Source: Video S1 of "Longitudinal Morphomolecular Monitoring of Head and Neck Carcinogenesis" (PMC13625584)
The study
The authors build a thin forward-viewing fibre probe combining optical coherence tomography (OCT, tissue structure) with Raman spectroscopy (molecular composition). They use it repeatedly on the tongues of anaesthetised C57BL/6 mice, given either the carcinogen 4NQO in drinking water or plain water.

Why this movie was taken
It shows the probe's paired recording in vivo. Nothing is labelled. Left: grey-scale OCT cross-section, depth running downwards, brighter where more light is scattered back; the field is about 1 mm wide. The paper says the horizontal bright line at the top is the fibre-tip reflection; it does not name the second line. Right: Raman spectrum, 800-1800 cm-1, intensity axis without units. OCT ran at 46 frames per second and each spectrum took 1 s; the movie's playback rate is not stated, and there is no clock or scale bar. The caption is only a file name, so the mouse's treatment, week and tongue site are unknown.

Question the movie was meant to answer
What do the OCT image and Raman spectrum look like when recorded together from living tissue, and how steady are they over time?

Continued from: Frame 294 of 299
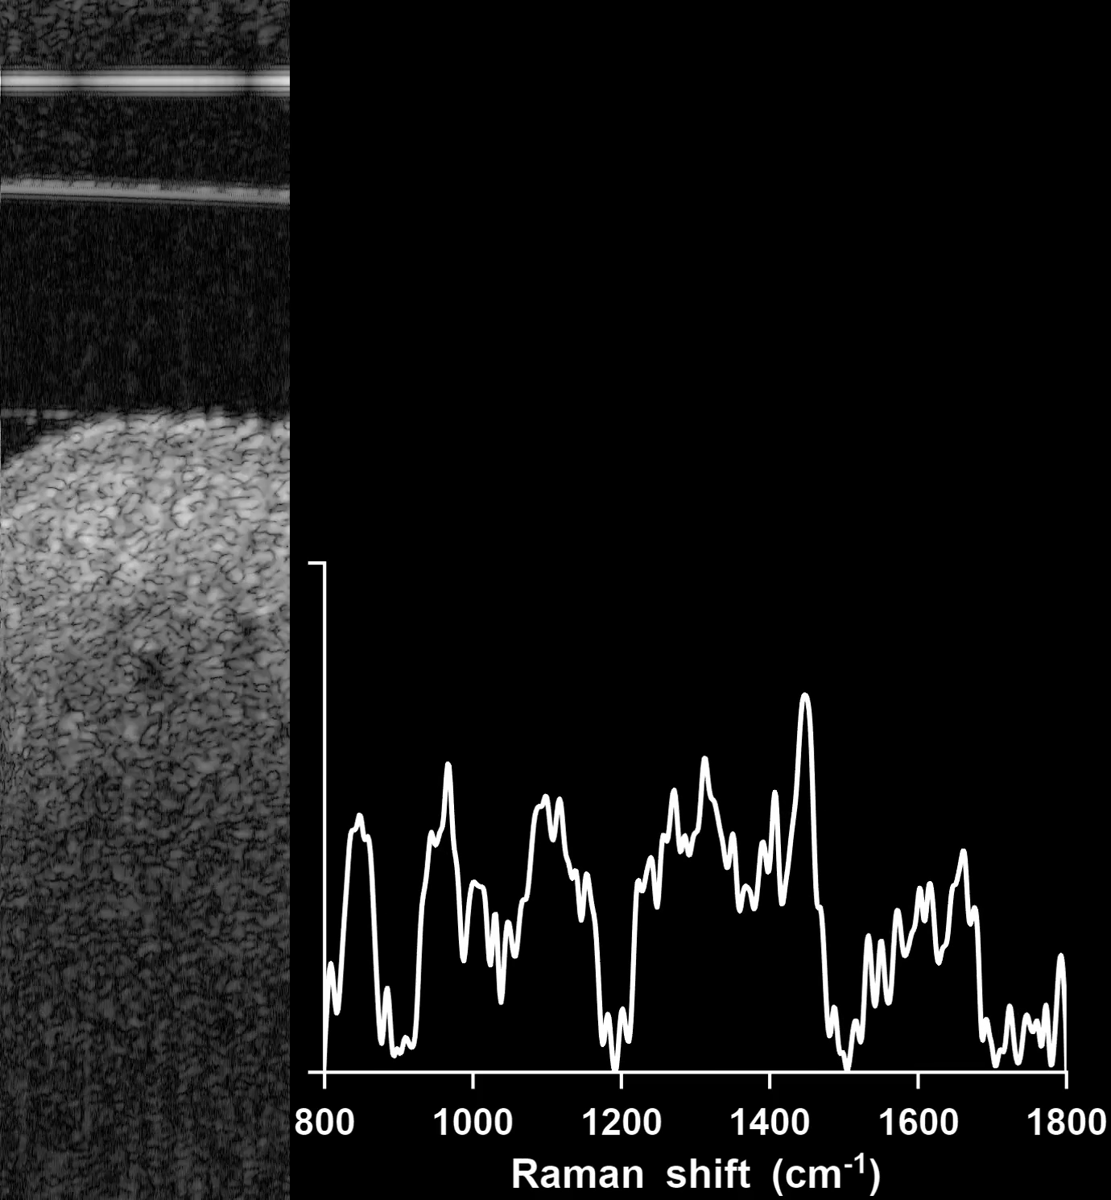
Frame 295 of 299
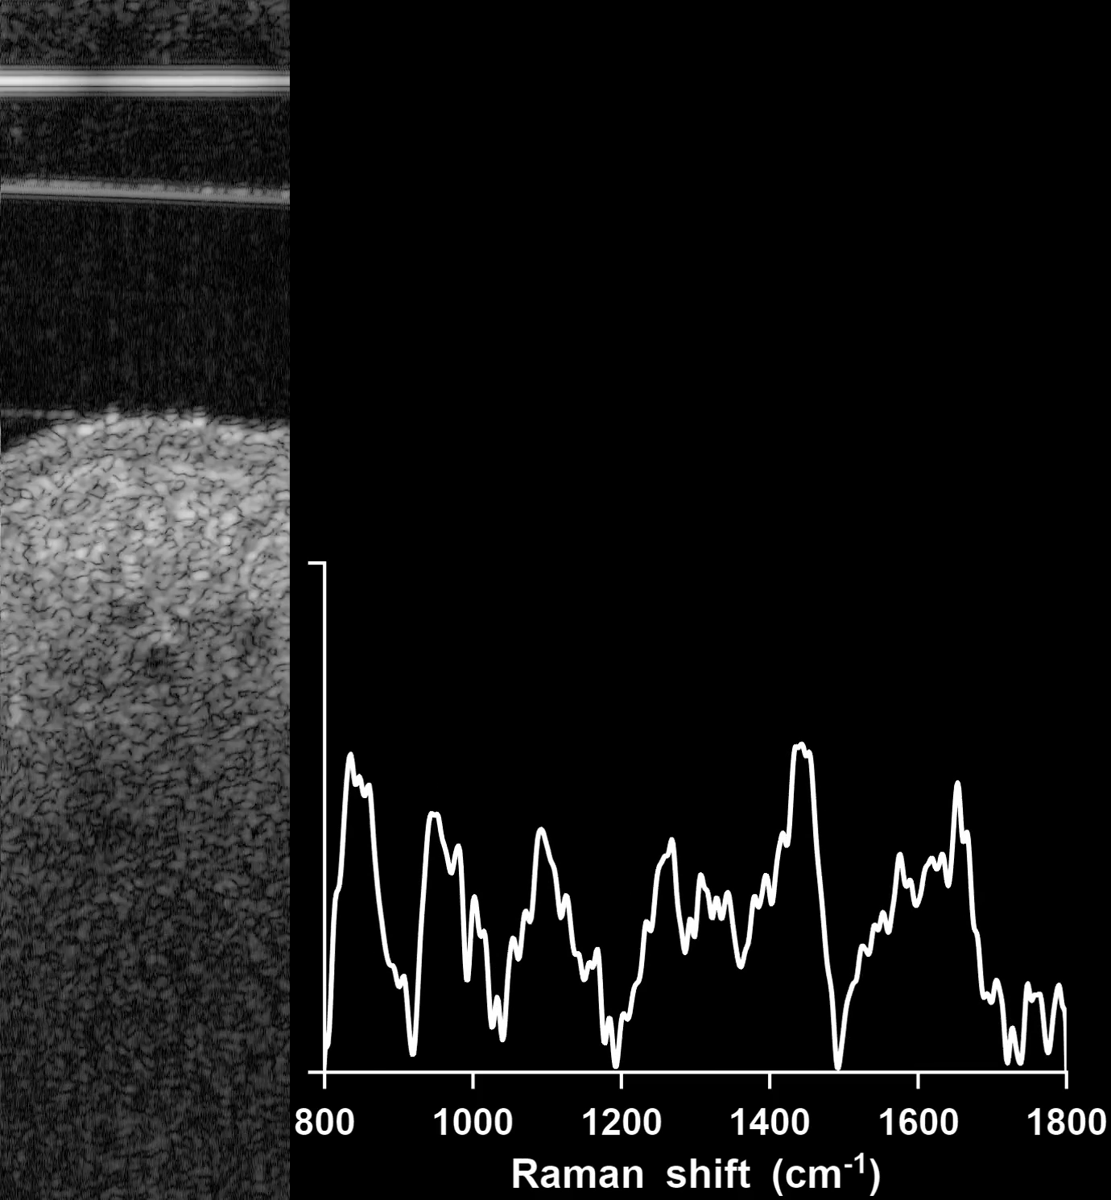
The mucosa has now been read chemically an eighth time, 42 frames after the seventh reading, over a second that included the fullest contact and renewed peeling. Proteins and lipids keep the CH₂/CH₃ band near 1443 cm⁻¹, still the tallest but lower, broader and flat-topped, while amide I with lipid C=C sharpens near 1654. Its height relative to the CH₂/CH₃ band has ranged from about 0.55 to 0.87 between readings, too much to serve as a protein-to-lipid measure here. A peak near 1267 recurs, supporting amide III/lipid =CH, but the one near 1310 is now much weaker. The peak near 1405, distinct in six of the seven earlier readings, is replaced by one near 1394, so a carboxylate assignment stays tentative. A small peak near 1003 sits on phenylalanine's line, as in the third reading, but remains ripple-sized.

The tissue barely moves in this step: its rounded shoulder and small central pocket stay nearly in place while the speckle changes. Noise, background subtraction and varying contact during acquisition explain the new spectrum better than altered composition.

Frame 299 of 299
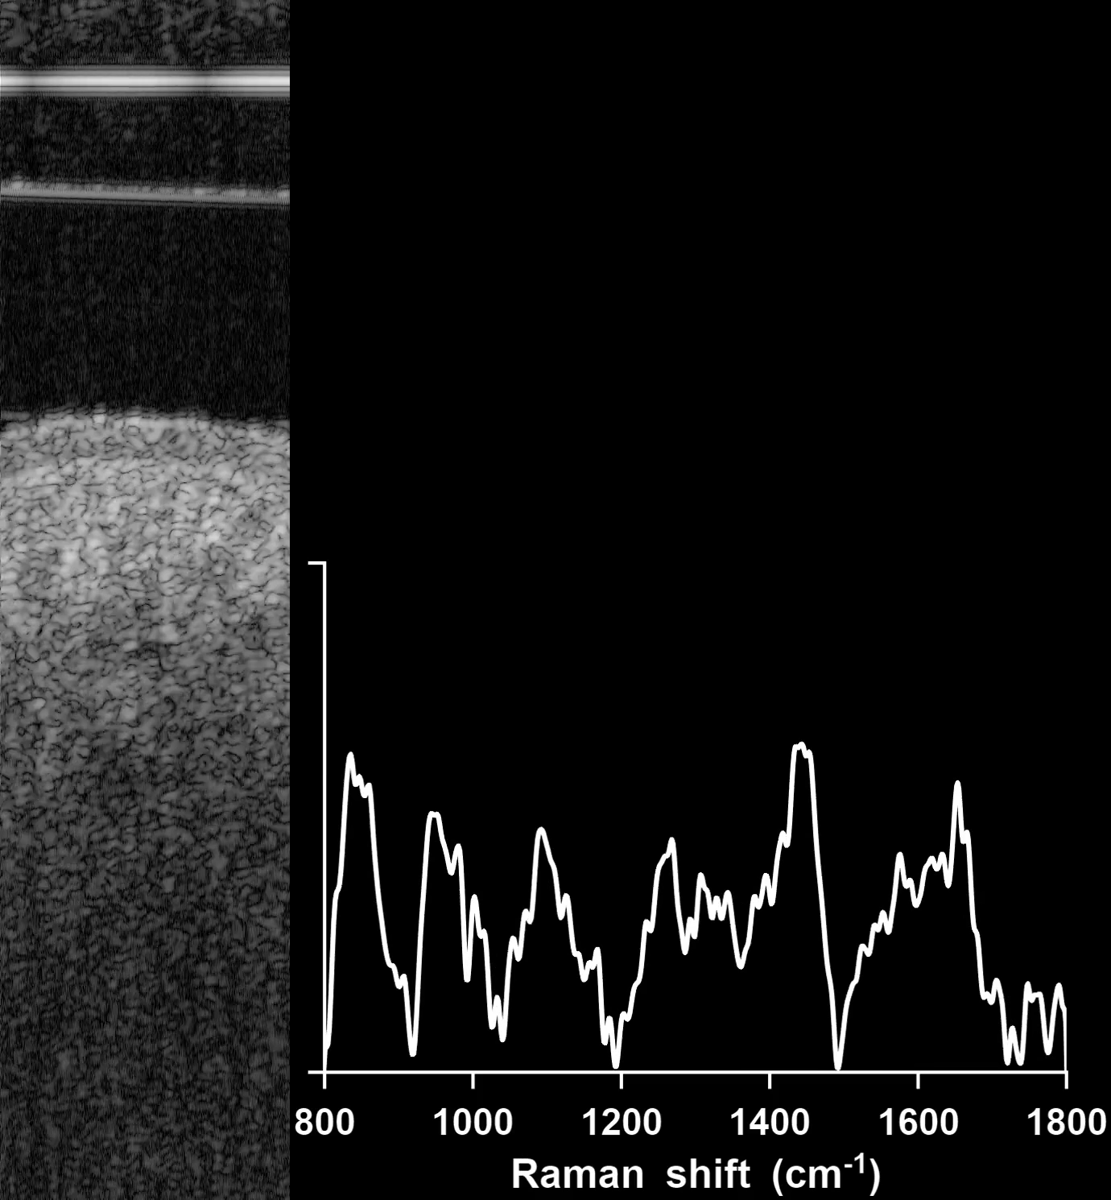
The tongue presses back against the probe, reversing the slow peel within about four frames. The rounded shoulder hardly moves at first, then rises until only a trace of the edge gap remains. This is too fast for remodelling; renewed pressure or a breathing-related shift probably flattens the soft mucosa. The central dark pocket and the bright scatterer just above it stay almost in place, so local flattening fits better than a large sideways slide. The pocket shrinks to a thin dark remnant. That could be a vessel or fibre gap being squeezed or leaving the plane, and flow remains unproven.

The dimmer band under the surface, present through most of the movie, stands out a little more as the mucosa flattens, partly because its layers now lie level across the width. It supports epithelium over lamina propria, though I cannot judge dysplasia from it.

The eighth Raman reading is still held. Across all eight, the CH₂/CH₃ band is the steadiest tissue signature, its normalised height varying by about 7% against 13% for amide I/C=C. Whole spectra correlate at 0.73–0.91, and the finer peaks remain too noisy to show changing composition.

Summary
Mouse tongue mucosa is a self-renewing squamous epithelium over collagen-rich, vascular lamina propria and striated muscle. Cells, fibres and their interfaces scatter light, giving the OCT image; proteins and lipids supply the Raman bands. Times below assume the stated 46 frames per second (about 6.5 s in total); if each 42-frame Raman interval is a full second, the movie lasts about 7.1 s.

From frames 1 to 174 (0–3.8 s) the mucosa stayed flattened, probably against the probe's outer face. The deep tissue beneath was jolted in short bursts (frames 1–5, 24–26, 82–85, 122–127, 166–169), with fine streaking that spared the upper tissue. After the last two bursts it recoiled to nearly its former position. One side withdrew from frame 175, revealing a rounded contour, and rocked irregularly to about frame 219 (4.8 s). It settled back by 252 (5.5 s), tipped the other way near 258, peeled again by 291 (6.3 s) and was nearly flat at 299. Dark pockets beneath the bright upper tissue moved, vanished and returned. These changes are mechanical; nothing shows growth, remodelling or carcinogenesis. Eight spectra appeared, about 42 frames (0.9 s) apart.

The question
Partly answered. Together, the recordings show a strongly scattering upper mucosa fading with depth, beside a spectrum with a CH₂/CH₃ band at 1441–1449 cm⁻¹, broad amide III/CH modes at 1250–1350 and amide I/C=C near 1655. Frames 1, 85, 166, 252 and 299 show five of the eight readings. Surface height was steady until frame 174, then contact varied. Upper-tissue brightness was steady within a few per cent up to then, whereas deep signal fell by about a third over the first 100 frames. Speckle changed throughout, but coarse structure held for tens of frames between jolts. The eight spectra enclose the same area within 1% of their mean, so they appear normalised and cannot report lost signal. They correlate at 0.73–0.91 (mean 0.85); the CH₂/CH₃ height varied by about 7% and amide I/C=C by 13%. Phenylalanine was never secure. Noise, background and contact cannot be separated, and treatment is unknown, so neither stable chemistry nor disease state can be judged.

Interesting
1. Deep tissue is jolted beneath mucosa held against the probe, then springs back: a mid-depth scatterer disappears at frames 123 and 166 and returns to nearly the same place within several frames. I am fairly confident this is motion, since the earlier plane comes back; its cause is a guess (breath, swallow, muscle twitch). Spacing of about 22–58 frames fits no single rhythm, and four of the seven Raman updates had no burst before them, which weakens an acquisition effect. OCT with a breathing sensor and tongue electromyography, with Raman acquisition on and off, would test this.

2. Dark pockets near the base of the bright layer (frames 2–26, 44–59, 215, 259–299) may be vessels, ducts or muscle clefts. I am fairly sure some are real structures, because one kept a fixed spacing from a bright neighbour, another slid steadily for 0.3 mm, and two late ones moved together about 0.4 mm apart. What they are remains open. Volumetric OCT registered to histology with CD31, cytokeratin and muscle staining would identify them.

3. A dimmer band between a thin bright surface line and brighter tissue appears in about 95% of frames up to 174 and follows the curved surface when the tongue withdraws. It is probably epithelium over lamina propria, matching the layer order in human oral OCT (PMC3414779). Confidence is moderate, since no depth scale or histology is available. Force-controlled OCT at one marked site, with matched histology, would test it.

